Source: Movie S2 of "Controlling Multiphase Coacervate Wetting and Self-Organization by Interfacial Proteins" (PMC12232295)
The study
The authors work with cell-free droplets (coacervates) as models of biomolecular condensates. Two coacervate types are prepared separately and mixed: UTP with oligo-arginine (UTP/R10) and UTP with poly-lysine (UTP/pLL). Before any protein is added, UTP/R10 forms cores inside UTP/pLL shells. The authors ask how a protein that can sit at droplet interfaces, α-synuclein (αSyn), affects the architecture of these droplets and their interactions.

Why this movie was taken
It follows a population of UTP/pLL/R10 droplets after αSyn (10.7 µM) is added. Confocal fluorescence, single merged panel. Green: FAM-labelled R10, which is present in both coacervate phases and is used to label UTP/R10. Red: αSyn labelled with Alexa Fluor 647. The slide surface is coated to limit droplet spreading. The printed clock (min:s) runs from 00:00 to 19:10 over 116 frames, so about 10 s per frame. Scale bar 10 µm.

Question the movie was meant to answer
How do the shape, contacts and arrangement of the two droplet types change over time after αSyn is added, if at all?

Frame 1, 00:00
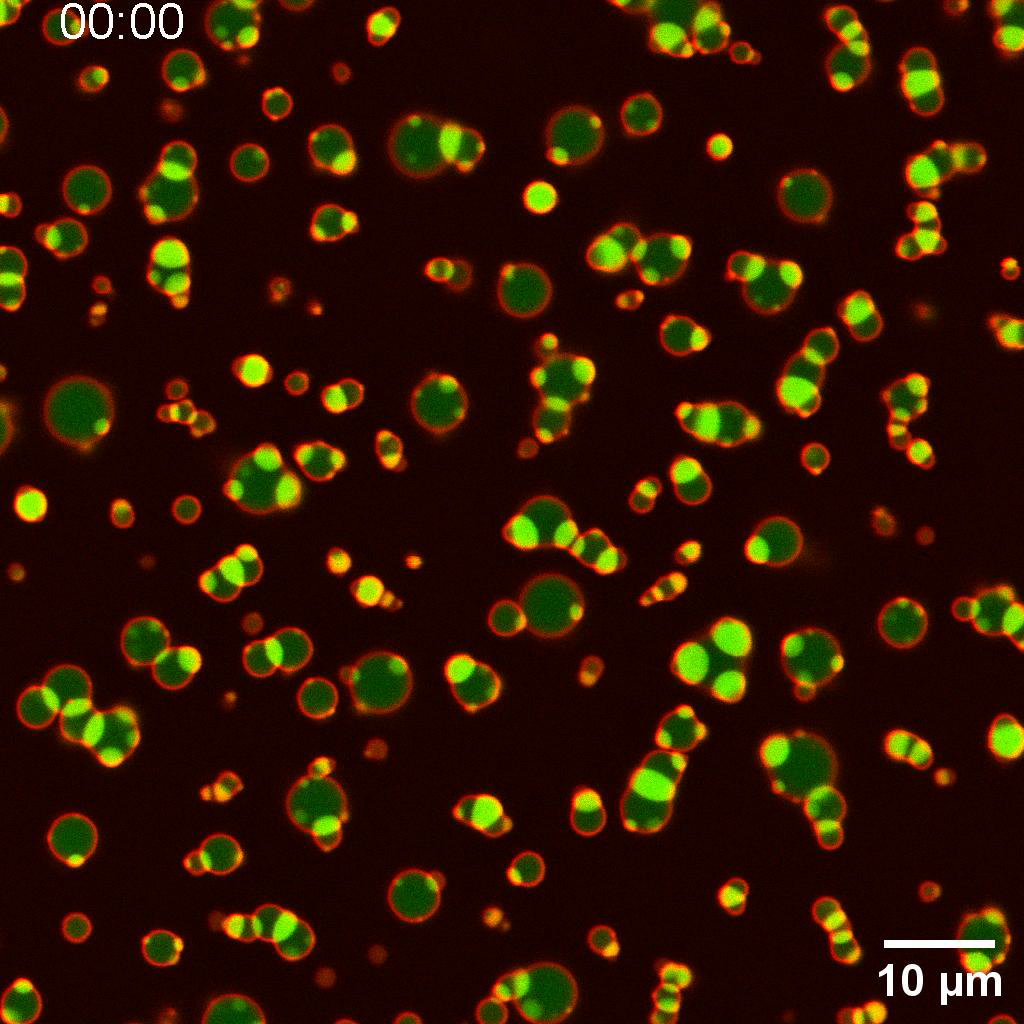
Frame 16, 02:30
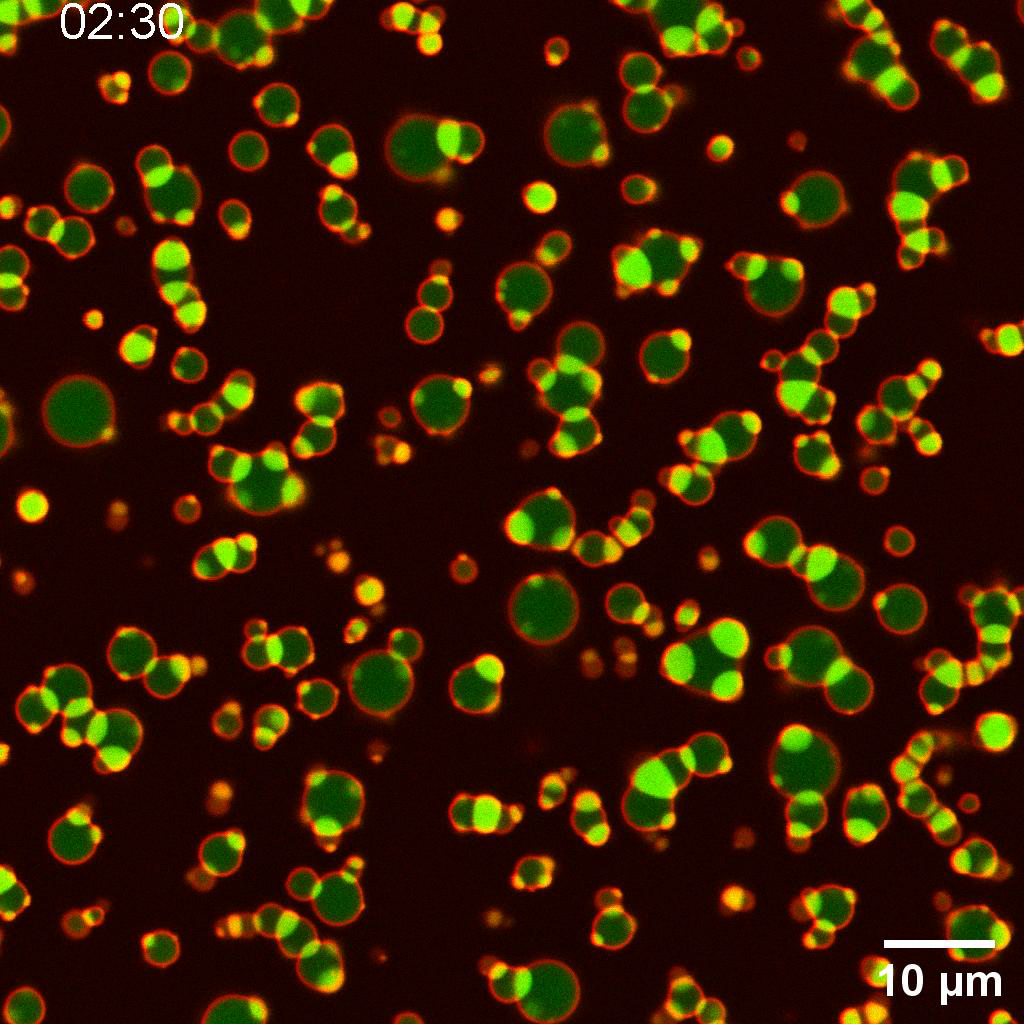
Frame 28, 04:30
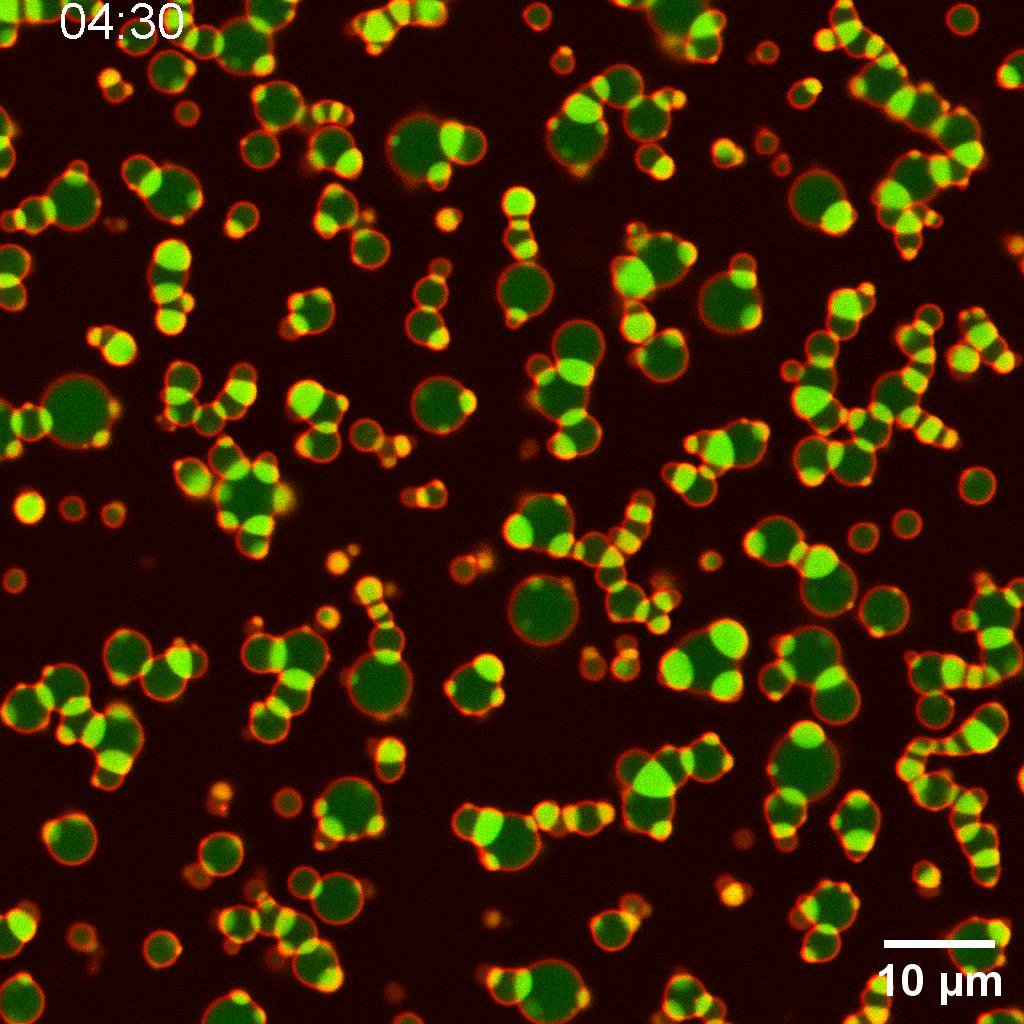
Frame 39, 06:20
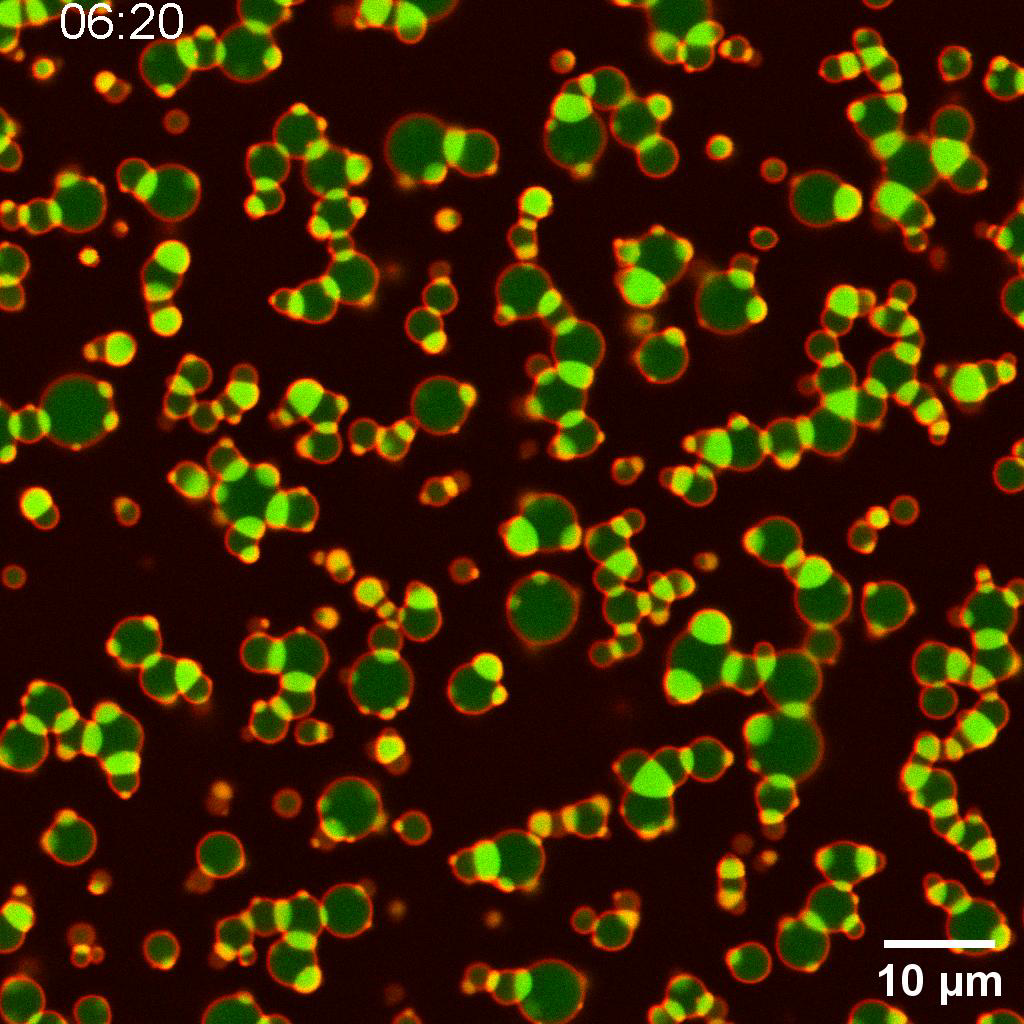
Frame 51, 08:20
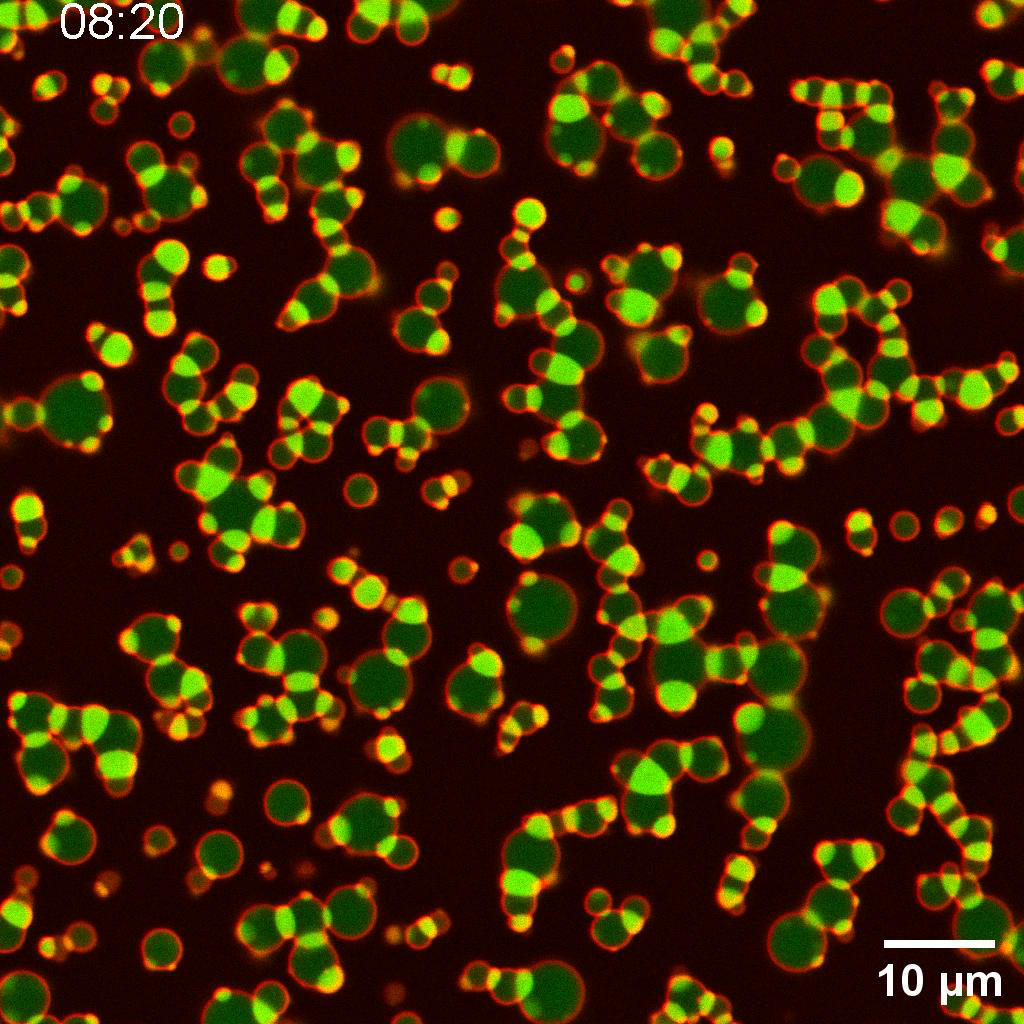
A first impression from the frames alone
Large and isolated droplets stay almost fixed in place for minutes, so the open architecture may partly reflect weak pinning to the coated slide. Seen: the large upper capped droplet and the lower-edge droplet keep almost the same position from 00:00 to 19:10. The lone right-hand UTP/pLL droplet shifts by only about a micrometre from about 10:10 to the end, while small droplets and rods travel and dock. Established knowledge: a free sphere a few micrometres across in a water-like medium should wander by several micrometres or more over this time, even when slowed near a wall. Inference: many large droplets are held by the substrate or confined by a local trap. They act as anchors while small, mobile pieces do the linking. Networks fixed at several points could stay open because anchors oppose capillary contraction, not only because αSyn limits fusion. The notes credit wetting and do not consider this mechanical role of the slide.

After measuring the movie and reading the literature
Some droplets stick weakly to the coated slide
On a slide coated so that droplets should not spread, some droplets of all sizes sit almost still for many minutes while others wander; a third of the well-tracked still ones later come loose, and this movie cannot show whether they hold the droplet networks open.

The droplets rest on a slide coated with PLL-g-PEG to stop them spreading. The first reader noticed that some hardly move, and all three named examples hold up: two large droplets strayed less than 0.5 um in 19 minutes, and the lone one moved 0.8 um over its last nine. A free droplet of the larger size should wander about 1 um every ten seconds. Drift and repeated frames do not explain it.

Stillness is not a privilege of big or solitary droplets. Of 82 long tracks, 23 are still and the rest wander, and size does not predict which; the same holds for 157 tracks in their first two minutes. A count of all detections does favour large ones, so a modest size effect remains possible. Long tracks over-represent slow droplets.

What holds them? No side view exists, so contact with the slide is inferred. A merger gives a useful hint: a free droplet should shift towards its partner. Of 16 still droplets that grew, 12 barely shifted, against 5 of 17 moving ones; three still ones shifted fully. Sticking in patches fits best. Crowding fits less well, since early loners stayed put as much and joining a network did not make droplets stiller (14 of 32 wandered more).

The hold is weak. Eight of 24 still tracks later moved more than 1 um away, and one large droplet jumped 3.4 um in ten seconds as structures docked on it.

Do such anchors keep the networks open? The decisive test, a different coating or a sample away from any surface, is not available. The indirect tests gave no support. Networks kept their size whether or not they held still nodes, outlines were equally open, and in 12 of 45 observations of large networks no tracked node was still. Fully unpinned large networks were few, so a small effect could be missed. The paper's account, αSyn tuning how the two liquids wet each other, needs no help from the slide, although its samples were imaged on coated slides.

In the other two movies a few droplets are still and others move. The parts of the paper read and Figures 1-3, S2-S4, S9-S10 and S18-S19 do not discuss pinning. Arrest of condensates on surfaces, and its effect on their size, is known from PMC11145189. What remains is an experimental caveat for this system.

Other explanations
1. Uniformly viscous medium: 5% as the sole cause. Against: two classes unrelated to radius. For: all tracks are slower than the water estimate.
2. Ordinary size-dependent Brownian motion: 3%. For: the all-detections size trend. Against: excursions far below estimate, and equal sizes differ.
3. Trapping by neighbours: 8%. For: some still nodes are in networks. Against: early loners and dimers stay as much or more, and joining a network did not still droplets (14 of 32 wandered more).
4. Artefact (repeated frames, drift, tracker selection): 4%. Against: frames differ throughout, drift is small, named droplets checked by independent circle fits.
For the open networks, αSyn-controlled wetting without help from the slide: about 75% as the main cause. For: alternating contacts, salt leaving beads on a string, chains intact for over 3 days, network form changing with αSyn dose. Against its being proven: Methods say all slides had the same coating.

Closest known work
PMC11145189 (passages opened), PNAS 2024, is nearest: condensates move freely on Pluronic F127, are arrested by deliberate biotin anchors with minimal wetting, and arrested ones stay smaller, attributed to less Brownian coalescence. Same: arrest without spreading. Differs: deliberate anchors, single-phase droplets. Left as new: unplanned, patchy and reversible arrest on PLL-g-PEG in a multiphase αSyn system; no structural effect was shown here.
PMC10586374 (passages opened), Langmuir 2023: condensates stick to common substrates, pinning biases fusion measurements, BSA droplets become immobile on PEG-silane. Differs: no multiphase networks.
PMC12716314 (passages opened): pH-switched multiphase wetting; nothing on pinning in the passages read.
PMC10355138 and PMC8613291 (search abstracts only): gel syneresis and retarded nucleolar coalescence; loose leads.

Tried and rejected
Contraction, solidity and before/after-joining tests for anchoring: null, with few unpinned networks and non-independent windows. Cap orientation as evidence of adhesion: dropped, because caps slide on the liquid surface. 'Only large or isolated droplets': not upheld in track-level tests, though detections give a size trend. Template tracking in other movies failed in some cases and only well-matched ones are counted. The fourth fit in a check, meant as a mobile control, failed and is ignored; wandering tracks in a check are the positive control.

